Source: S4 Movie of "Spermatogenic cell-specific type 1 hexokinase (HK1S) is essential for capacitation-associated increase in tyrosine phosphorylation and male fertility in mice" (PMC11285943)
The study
Hexokinase catalyses the first step of glycolysis. HK1S is a form of type 1 hexokinase specific to spermatogenic cells. The authors use CRISPR/Cas9 to delete the HK1S-specific N-terminal region in C57BL/6 mice and ask what this enzyme does in sperm and in male reproduction.

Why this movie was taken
It is one of four movies comparing sperm from Hk1s+/− (control) and Hk1s−/− (knockout) males at two times in TYH medium: 10 min (called non-capacitated) and 2 h (called capacitated). This one shows Hk1s−/− sperm, isolated from the cauda epididymis, after 2 h in TYH at 37 °C and 5% CO2. It is a single-panel, label-free, greyscale recording; the methods give Hoffman modulation contrast on an Olympus IX71. There are no fluorescent markers. The caption describes it as original magnification ×200. The paper calls these recordings real-time videos; frame interval and scale bar are not given, and no clock is visible in the frames supplied.

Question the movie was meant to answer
How do sperm lacking HK1S move after 2 h in capacitating conditions?

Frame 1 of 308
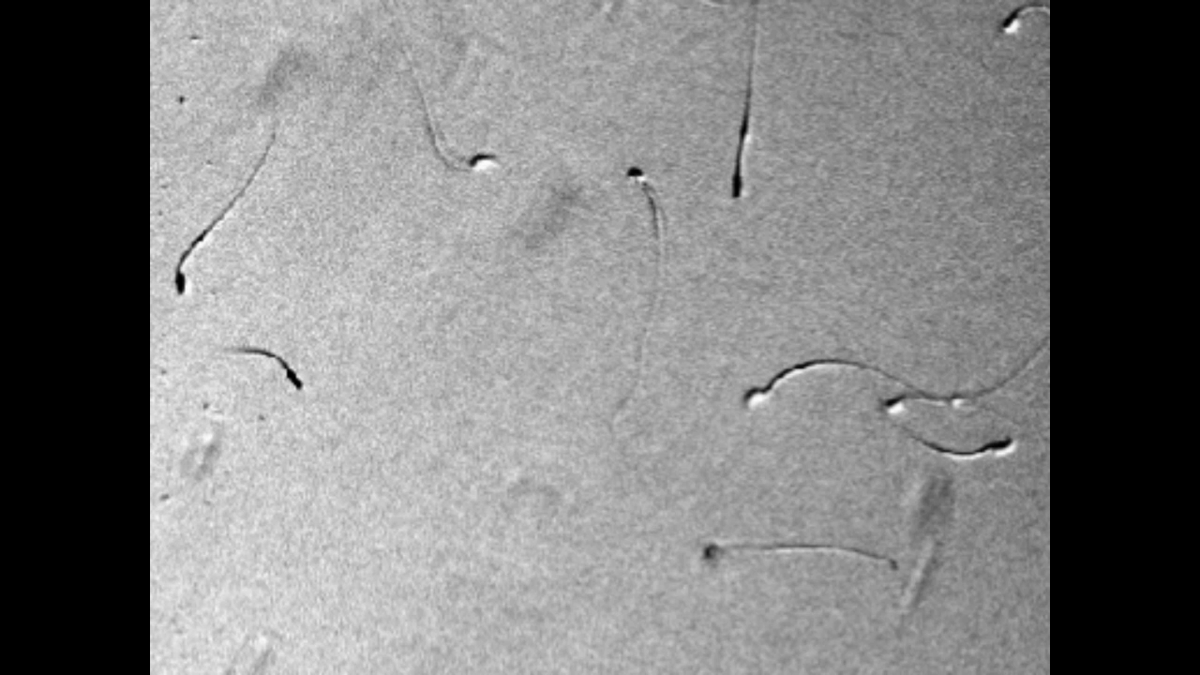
These are mouse sperm, each a motile cell with a hooked head, a mitochondria-packed midpiece and a long principal piece. Dynein motors along the axoneme burn ATP to slide microtubules and bend the tail. Mitochondria supply ATP near the head; from other work, glycolytic enzymes bound to the fibrous sheath make it locally along the principal piece. HK1S starts that pathway by phosphorylating glucose, and its germ-cell-specific N-terminus probably helps place it there. In normal sperm, bicarbonate, calcium and albumin in capacitating medium drive cAMP/PKA signalling and calcium entry through CatSper, shifting many cells to hyperactivation: deep, asymmetric bends that help them penetrate the egg coat. These knockout sperm have had 2 h for that switch, so the movie tests whether they can power a vigorous beat without HK1S.

The sperm are dispersed, with about ten visible heads and recognisable tails, so the mutation has not stopped flagella from forming. Most tails hold nearly straight or shallow curves; a few bend more strongly, one close behind its head. Tails that fade along their length probably leave the focal plane. One still cannot separate a beating tail from a stalled one, so motility, hyperactivation and capacitation remain open.

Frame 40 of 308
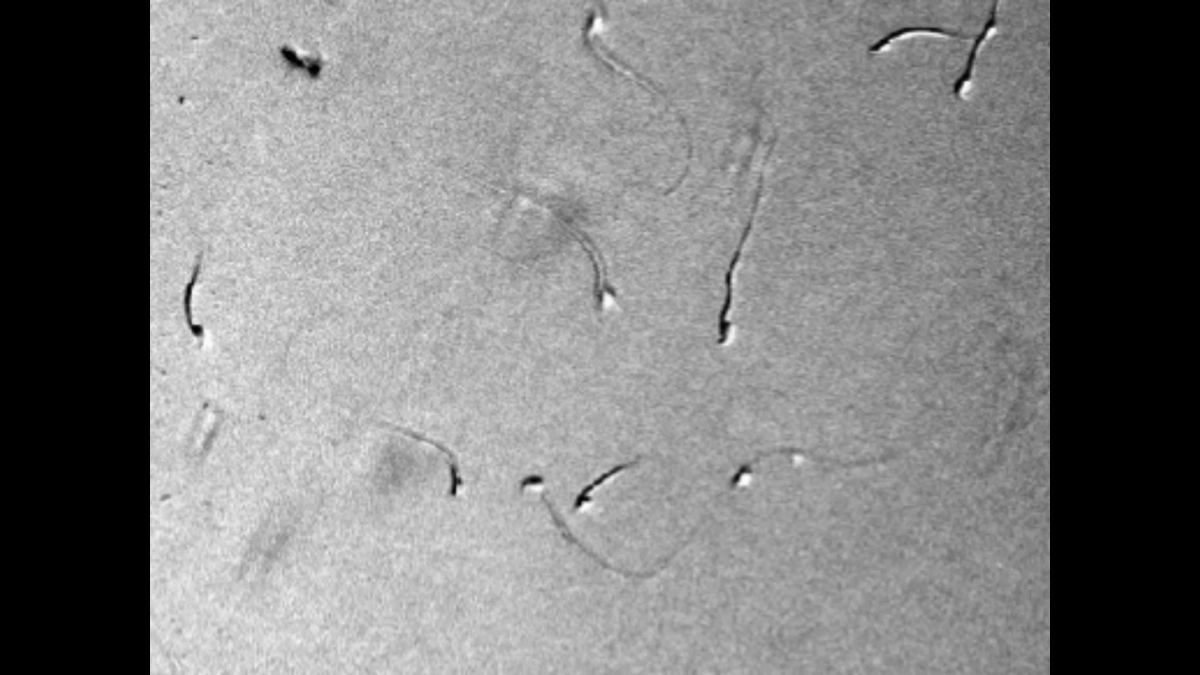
The knockout sperm are swimming: their flagella make enough ATP to push the cells forward two hours after release. At least six cells advance head-first along fairly steady headings in different directions, which rules out fluid drift. The sperm lying lowest in the field travels most of a visible tail length. One cell near the left alternates the curve behind its head from side to side as it advances, as expected when dynein sliding switches between opposite sides of the axoneme.

So losing HK1S has not stopped the motor. TYH contains pyruvate (0.5 mM in the standard recipe, PMC11192932), which can feed midpiece mitochondria without hexokinase, and another hexokinase may also remain active; the movie cannot separate these sources.

The sperm at the left edge gains little ground while bending sharply near its neck, and the lowest sperm ends in a deep curve. These could be hyperactivated strokes. The steady paths of most cells do not settle it, because hyperactivated mouse sperm that roll can also keep a nearly straight average path (PMC4354980). With no frame interval or control here, reduced speed or beat frequency cannot be judged.

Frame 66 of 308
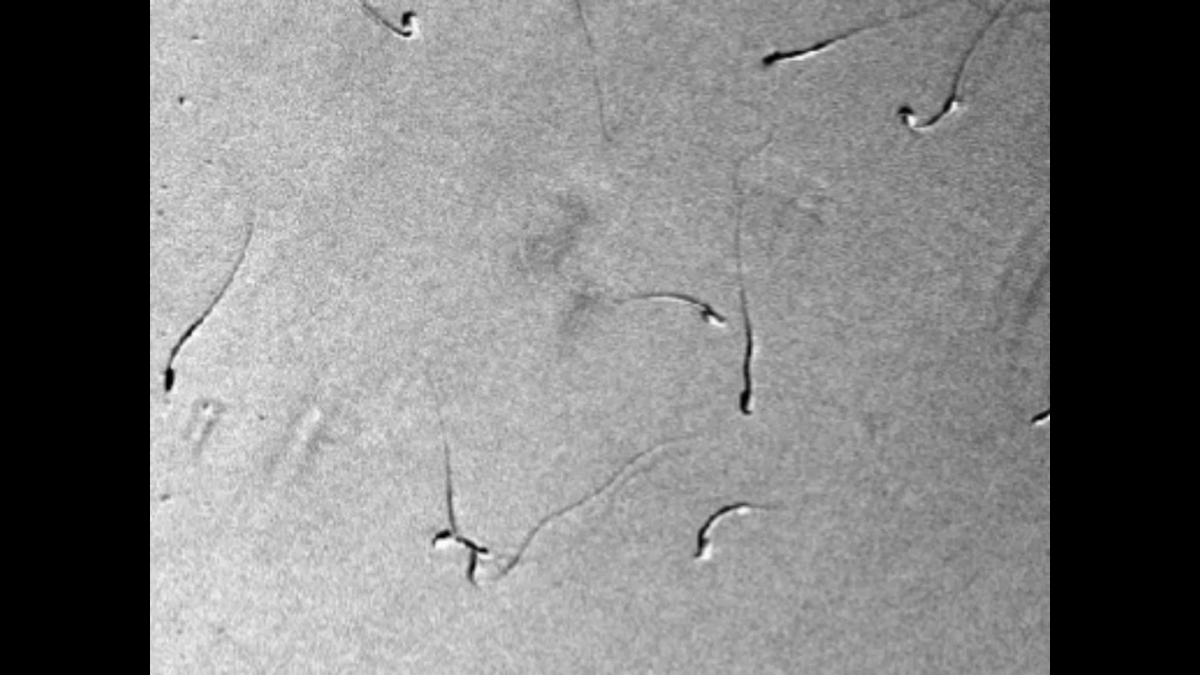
The knockout sperm keep beating and swimming, so their ATP supply still outlasts single strokes. Most tracked cells gain only about a quarter to half of a tail length, while their heads swing from side to side as bends form and relax. Some recorded images repeat, so brief standstills do not show stalled flagella.

The beat differs between cells. The central-right sperm advances with an almost straight tail. The central sperm bends twice toward one side, flips to the opposite side by frame 58 and is bent back again by frame 62, while its head sweeps across; that reversal is what alternating dynein sliding would give. One of the upper-right pair ends in a deep J, its head swung back from its foremost position. One such bend resembles a hyperactivated stroke, in which calcium is known to make the beat asymmetric, but a single pose cannot show that it recurs, and rolling can swap the side on which a bend appears.

The left-edge sperm has now unbent and moved forward, which weakens the earlier hyperactivation reading for that cell. Three lower sperm converge and overlap; their paths probably cross, and nothing yet shows adhesion.

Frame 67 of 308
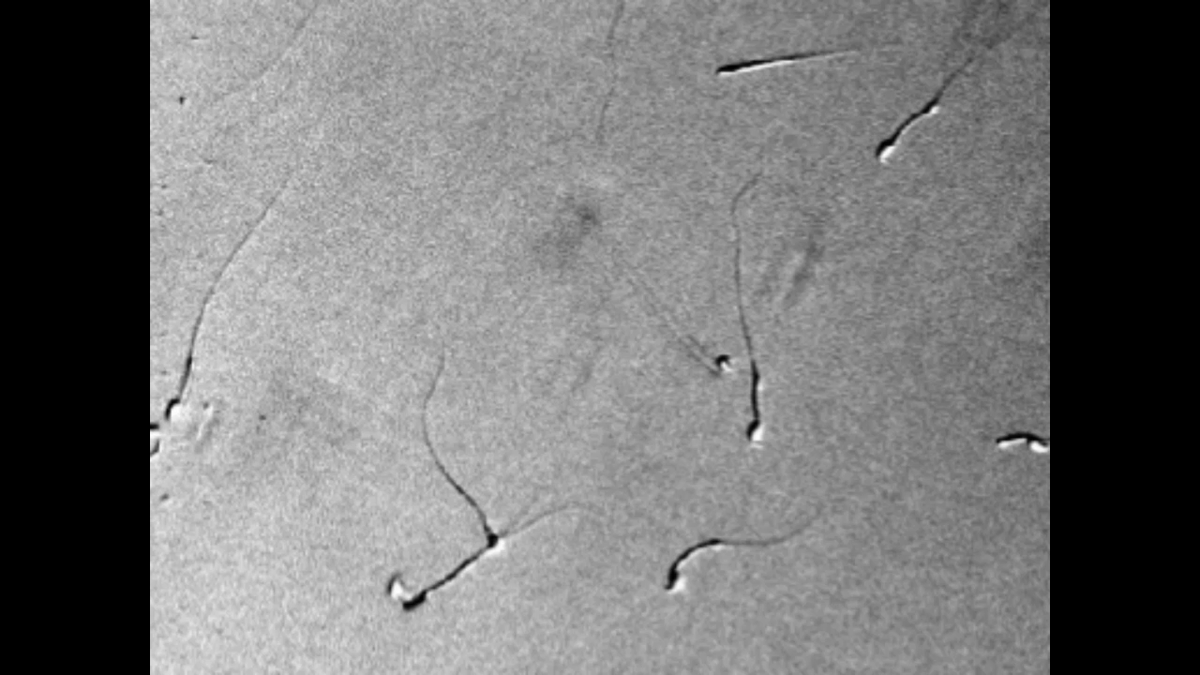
The knockout flagella all take up new bends in this one step, so dynein activity is still switching along the axoneme. In the upper-right pair, the J-shaped tail has unbent and its head has moved ahead, while its neighbour has straightened and also advanced. That relaxation makes the J-bend a phase of the beat rather than a locked tail. The left-edge and central-right sperm keep their headings. The left-edge head now shows a different profile, probably because the cell rolled, and a second head has entered beside it.

The lower-right sperm has gone from a single arc to an S, as expected if a new opposite bend is forming along the tail. With changes this large between images, beat frequency cannot be counted.

In the lower cluster only two tail lines can be traced, so two of the three converging sperm now probably lie over each other, their heads well beyond the point where the third sperm's head meets their tails. The overlapped end is bent sharply at the neck; crossing remains likelier than adhesion.

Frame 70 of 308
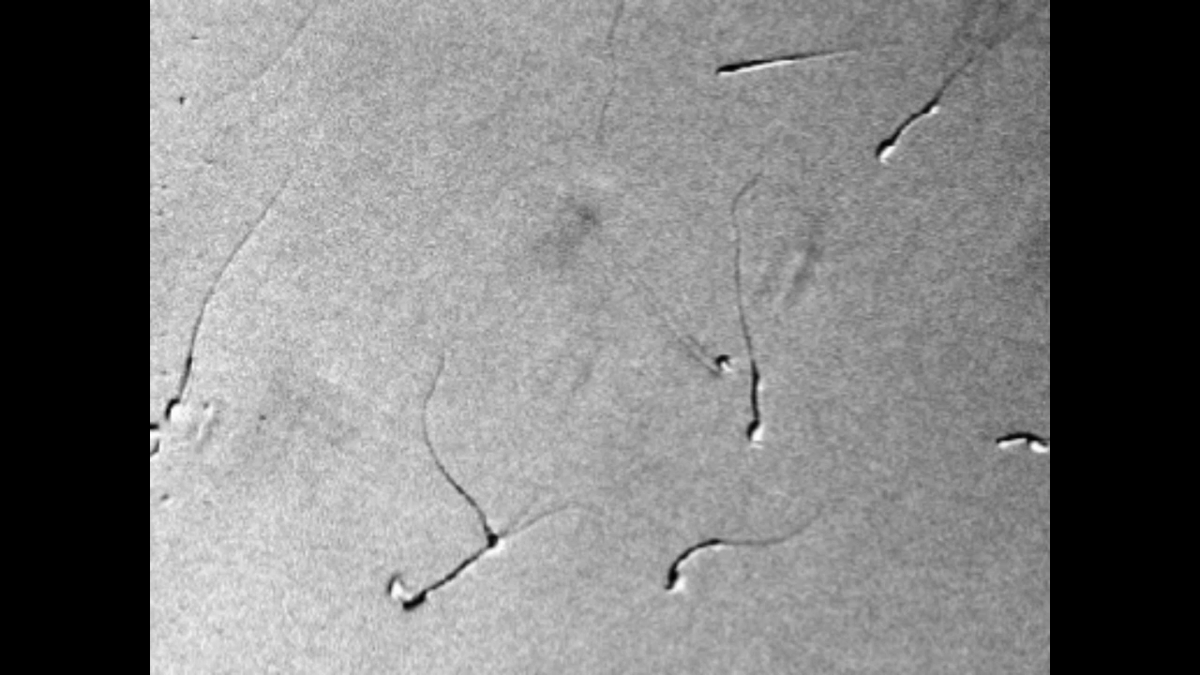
None of the knockout sperm visibly moves over this interval: every head, bend and tail keeps the pose it had at frame 67. Separate cells caught in different phases of the beat would not all stop together and hold, so this is almost certainly one repeated image. It is not evidence of ATP exhaustion or of flagella locked in rigor, and it adds nothing on hyperactivation or on whether the lower crossing sperm adhere.

The hold does affect how the last change should be read. If each new image follows a gap in recording, the cells had longer to move than a single frame step suggests. Mouse sperm are known to beat several times a second (about 6–9 times in activating medium and about 4 in one hyperactivated cell, PMC4354980), so the flagella could have completed one or more whole beats between those two poses.

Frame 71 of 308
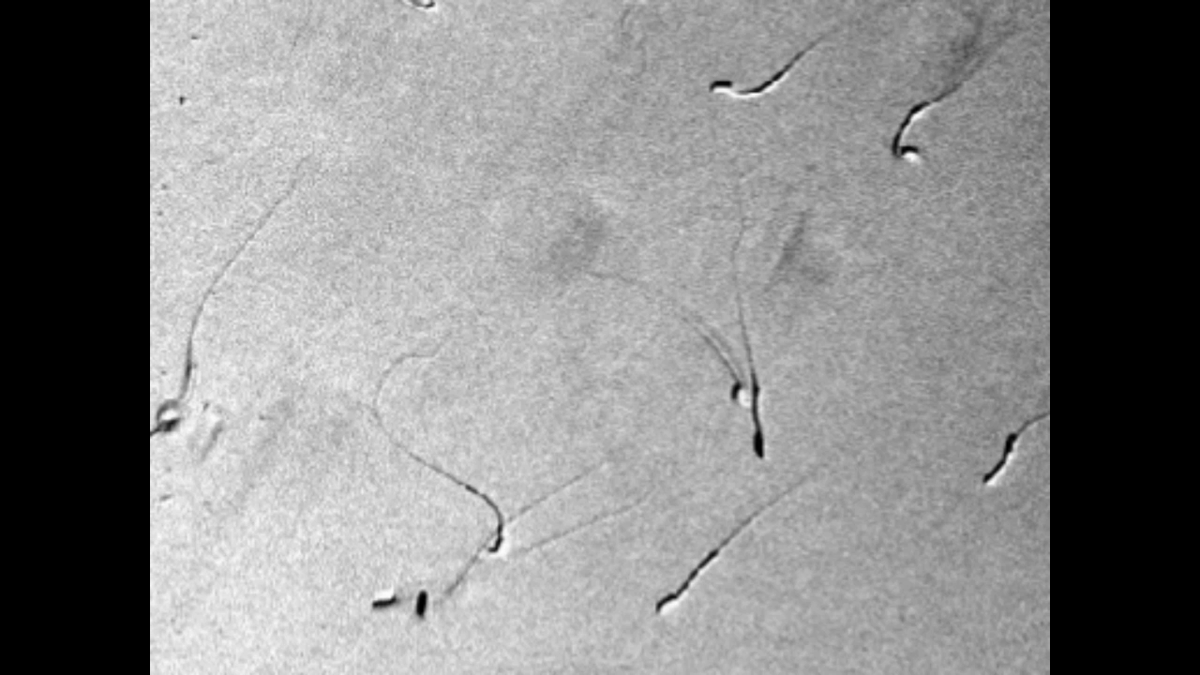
The knockout flagella are actively reforming bends again after the repeated image, and headway differs between cells. The crossing sperm with the tail curving away from its neighbours has thrown a deep bend just behind its head and an opposite one further along, yet its head has barely advanced. That resembles a large-amplitude, hyperactivated stroke, but two poses cannot show whether it recurs asymmetrically.

The lower-right sperm has lost its S and lies nearly straight after a short advance, so dynein-driven bends are forming and clearing along its tail. The uppermost sperm does the reverse, bending from straight with little headway. The central-right sperm advances steadily, its narrower head profile suggesting a roll.

The lower cluster now separates again into two short, dark heads with two faint tails besides the bent sperm. All three cells are therefore still there, and two of them had simply overlapped. The bent sperm still changes shape freely between them, so adhesion is unproven.

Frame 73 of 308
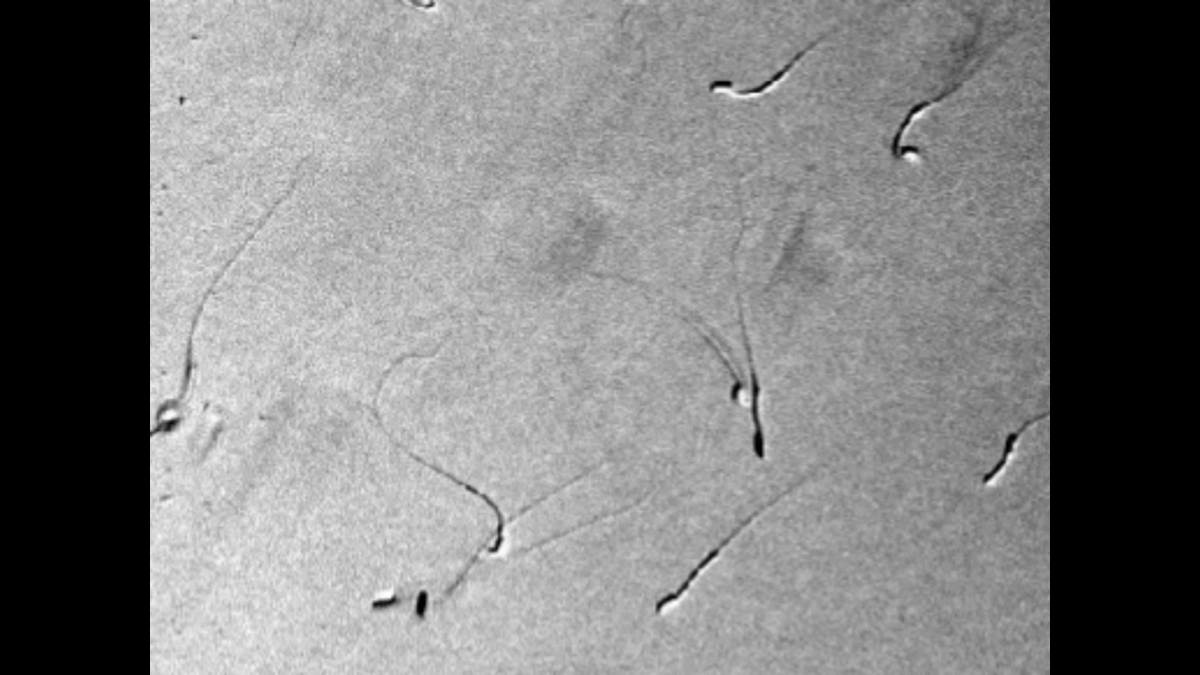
The knockout sperm show no new movement: every head, neck bend and tail, including the crossing sperm's deep bend and the lower-right sperm's nearly straight flagellum, keeps its frame 71 pose. Free-swimming cells in different beat phases would not all halt at once, so this is again almost certainly a repeated image, not dynein stalling as ATP runs out.

The new poses at frames 67 and 71, each then held, suggest that the movie refreshes about every four frames here. Mouse flagella are known to beat several times a second, so a bend could form, travel and clear unseen between refreshes. The crossing sperm's large bend therefore remains a single sample of its stroke, not a sustained, hyperactivated one. Whether the three cells in the lower cluster touch also remains unresolved.

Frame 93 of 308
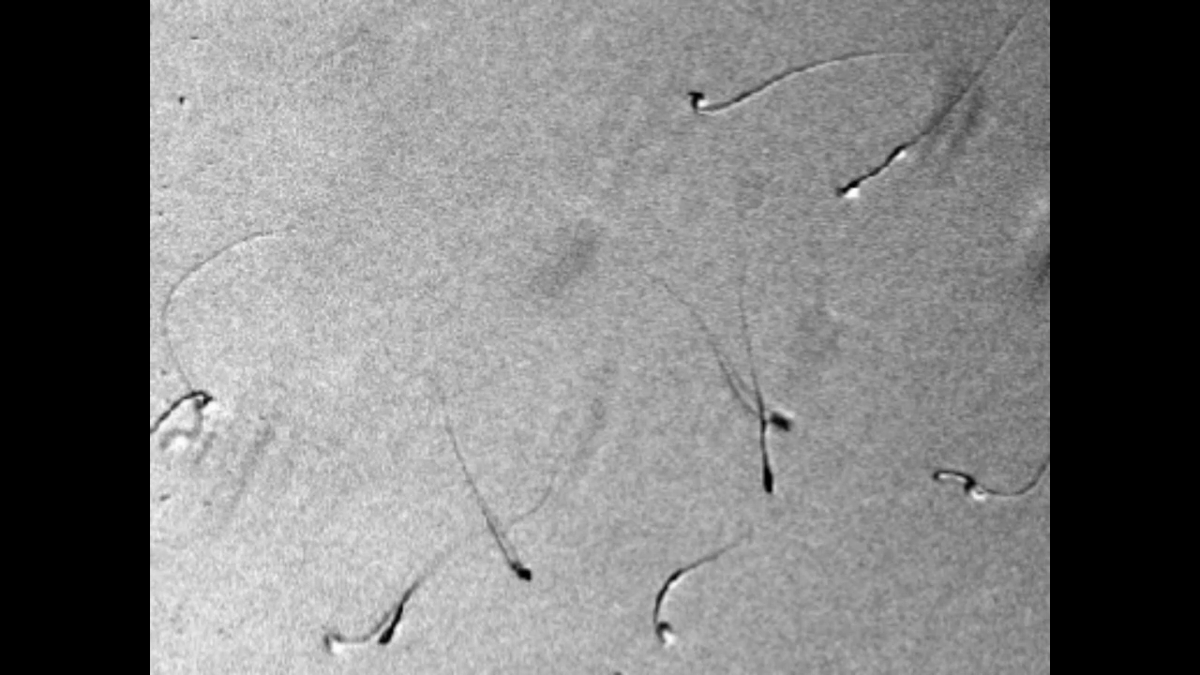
The knockout flagella are still reversing their bends, so after 2 h ATP supports dynein switching between the two sides of the axoneme. The crossing sperm replaces its deep bend with a J toward the opposite side by frame 76, then straightens by frame 83, its head gaining little ground. That weakens a persistently one-sided, hyperactivated beat in this cell, though rolling could also reverse the apparent side.

The right-hand sperm of the upper pair straightens and advances about a third of its visible tail, while a sperm that came in from the right edge advances as it forms an S. The lower-right sperm bends from straight into an arc, yet barely progresses. One central sperm's head crosses its neighbour's tail as both move on, so neither appears held there.

The two lower heads stay distinct in each new pose, confirming three cells in that group. The frame 83 pose holds through frame 93, so my roughly four-frame refresh was not regular; this long standstill is no evidence of energy failure.

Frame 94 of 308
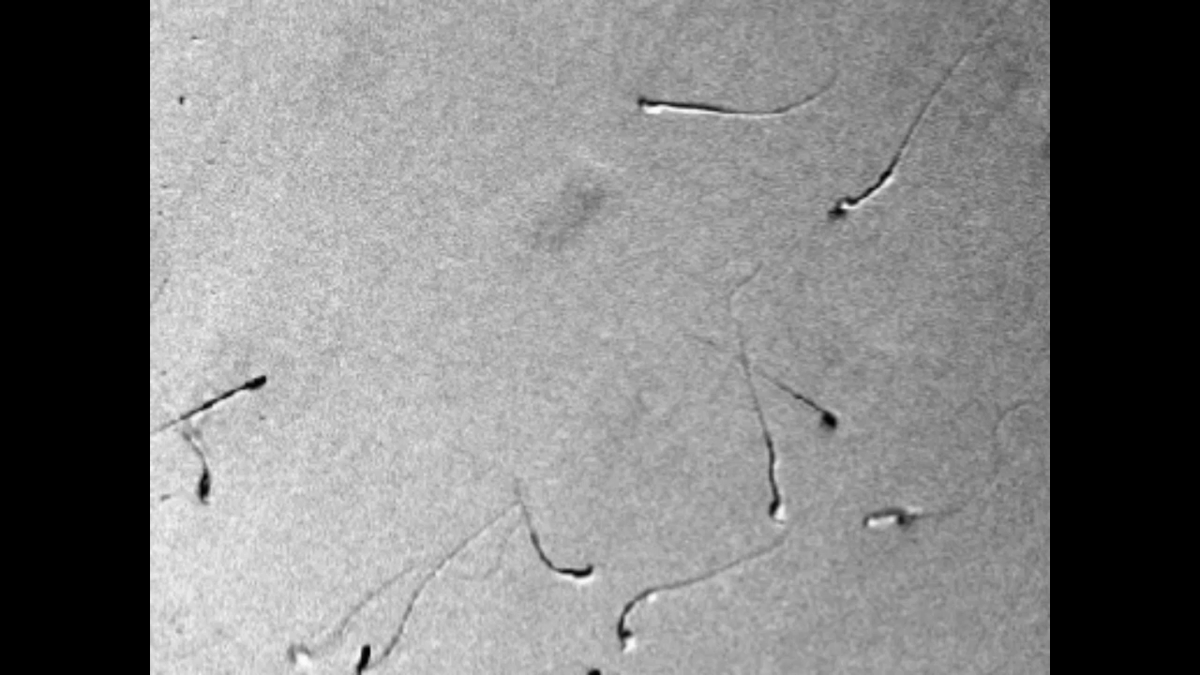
The knockout flagella are still both reversing bends and driving the cells forward, which fits my reading of the long hold before this as a repeated image rather than an energy failure. Most tracked heads gain about a tenth to a third of a tail length. The uppermost sperm moves ahead while its front half straightens and its curve shifts toward the tail tip, and the lower-right sperm turns a simple arc into an S. The sperm that came in from the right edge also advances, its elongated head and fading tail suggesting that it rolled or swam obliquely to the focal plane.

The sperm beside the lower pair goes from straight to a deep J yet still gains ground, so large bends here need not mean the poor progress of hyperactivation.

The central neighbour pulls clear of the tail it was crossing, and two left-edge cells now show separate heads on diverging headings, both arguing against adhesion. The lower pair's two heads keep distinct tails, so with the J-bent sperm there are still three cells in that group.

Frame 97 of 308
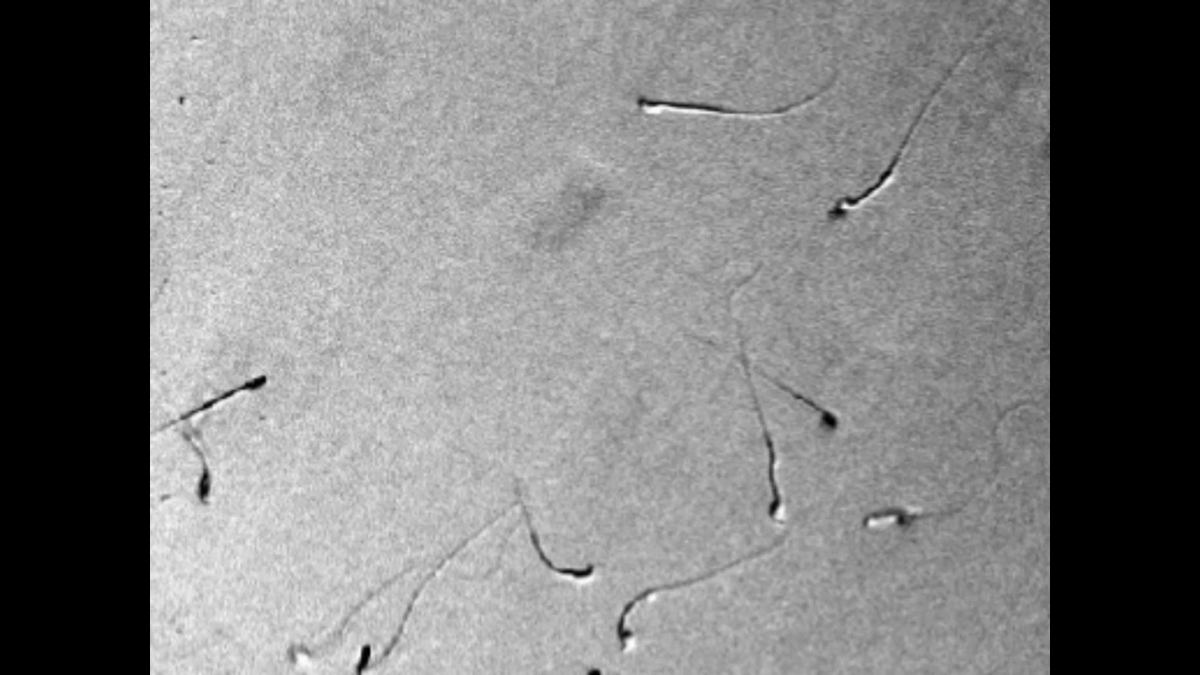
The knockout sperm show no new movement: the deep J beside the lower pair, the lower-right sperm's S and the uppermost sperm's tail-end curve all keep their frame 94 poses. Independently beating cells caught at different phases would not stop together, so this is again almost certainly a repeated image and not a sign that ATP has run out or dynein has locked in rigor.

The hold also limits what the preceding advance can say about energy supply. The tenth to a third of a tail length gained at frame 94 followed a pose held since frame 83, so the cells may have had several frames' worth of swimming time, possibly spanning more than one beat. That advance shows the flagella generate thrust without HK1S, but it cannot be turned into a speed, and whether these sperm swim more slowly than controls or hyperactivate remains open.

